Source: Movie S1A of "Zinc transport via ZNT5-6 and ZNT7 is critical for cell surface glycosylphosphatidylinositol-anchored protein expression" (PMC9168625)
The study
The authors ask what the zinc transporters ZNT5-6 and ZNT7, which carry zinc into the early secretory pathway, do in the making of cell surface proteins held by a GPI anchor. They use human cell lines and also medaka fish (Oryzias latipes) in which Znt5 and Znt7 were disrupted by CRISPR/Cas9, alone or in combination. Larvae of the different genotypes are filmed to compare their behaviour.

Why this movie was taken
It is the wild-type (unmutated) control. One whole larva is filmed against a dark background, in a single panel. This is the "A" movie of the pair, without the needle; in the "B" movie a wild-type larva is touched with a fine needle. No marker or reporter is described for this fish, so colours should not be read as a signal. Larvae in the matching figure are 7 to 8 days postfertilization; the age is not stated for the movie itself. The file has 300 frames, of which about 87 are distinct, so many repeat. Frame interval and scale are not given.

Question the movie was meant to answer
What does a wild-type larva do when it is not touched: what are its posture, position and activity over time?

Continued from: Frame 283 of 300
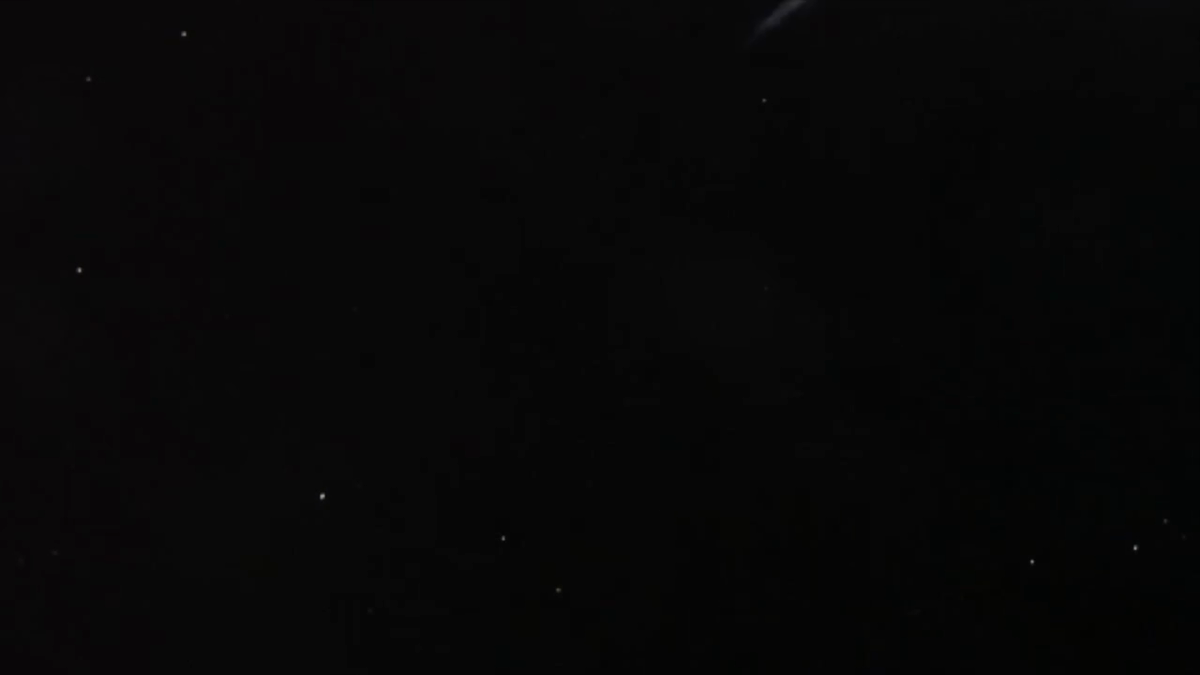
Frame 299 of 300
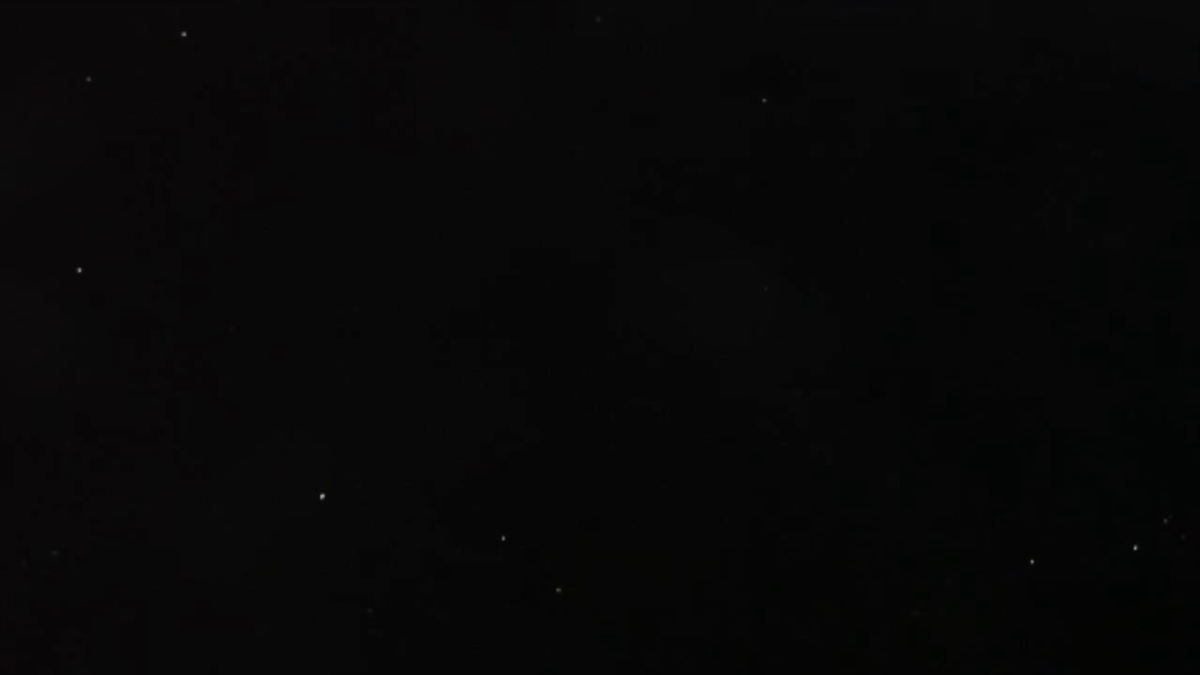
The larva is still active as it leaves the field for good. Its tail tip gives way to a shallow rounded edge that bulges toward the larva's right, probably the outer flank of a tail now bent left, as in the earlier alternating strokes. Left-side tail muscle is therefore probably shortening. That edge then slides forward along the exit path by about 15% of body length in one step, faster than the preceding creep, and is gone. The larva has probably swum off on a stronger stroke, though so little tissue shows that a turn or drift is not excluded. A speck then drifts in near the exit, perhaps carried by water the tail stirred.

Across the movie, this wild-type larva stays upright whenever its body can be judged, despite some lean. It hovers with its fins, turns, swims in bouts and changes location with no needle visible. That is the baseline for the mutants, but it cannot by itself show what ZNT5-6 or ZNT7 contributes, and without a time scale no speed or bout rate can be measured.

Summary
This wild-type larva moves with two partly separable motor systems: paired pectoral fins, which beat during slow swimming and hovering, and trunk and tail muscle, which drive swimming. In other fish larvae, hindbrain and spinal circuits coordinate these, while the inner ear and swim bladder support balance. In zebrafish larvae the fins seem to serve skin respiration more than thrust or stability (PMC4097112).

It starts upright and nearly straight (frame 1), then moves its fins and adds tail bends to swim forward (frames 23-47). By frame 79 it has stopped travelling but its left fin still works. A left turn of about 40-45° (frame 83) leads into a faster swim (frames 87-99), in which opposite bends in series and a bend shifting tailward support left-right muscle alternation with a travelling wave. The tail lingers at the edge of view, still beating, and is gone by about frame 171. The larva re-enters slowly and head first (frames 199-227), turns right and bursts by about half a body length in one step (frame 243). It leaves with its tail still alternating at the edge (frames 247-291). The picture refreshes evenly, every fourth frame, so steps can be compared, but the true tempo is unknown and tail or fin beats may fall between views.

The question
The movie answers this partly. Without a visible needle, the larva keeps its back toward us whenever its body can be judged, despite some lean (frames 1-91 and 227-243). It does not stay in one place: it swims, hovers, turns, leaves, returns and leaves again. Activity is intermittent and looks spontaneous, although an unseen disturbance cannot be excluded. In the companion needle movie, the touched wild-type larva bends sharply and is gone within a few refreshed views, whereas this larva's first departure takes many.

The empty views, as at frames 179 and 299, show only that it has left the field, not whether it is upright. A diffuse glow that tracks the larva, probably its out-of-focus reflection, keeps moving while the field is empty (frames 175-195), so it was probably not resting then. One larva with no time scale gives no speed, bout rate or normal range, and the movie alone shows nothing about ZNT5-6 or ZNT7.

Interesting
First, the left fin keeps beating when the tail has stopped driving the body (frames 47-79), and the right fin folds as the tail-driven swim speeds up (frame 91). This could reflect separate fin and tail commands with speed-dependent fin tucking, as in zebrafish (PMC4097112). I am fairly confident of the separation, less so of the tucking. High-speed filming with fin and tail tracking, then hindbrain calcium imaging, could test it.

Second, the larva leans during straight swimming, the lean eases or partly reverses around the left turn (frames 83-99), and it returns at frame 243. The right flank shows both on the way out and on the way back, at nearly opposite headings, so a fixed oblique view alone would not explain it. Active roll control, passive twisting or a habitual lean remain possible. Confidence is low; simultaneous top and side cameras would decide.

Third, the larva leaves head first and comes back head first (frames 91-227), so it turned out of view, perhaps at a wall; the glow's sideways and forward sweep (frames 171-195) fits this. I am fairly sure of the turn, but its cause is a guess. Whole-dish tracking in dishes of different sizes, in light and darkness, would test for wall-guided turning.

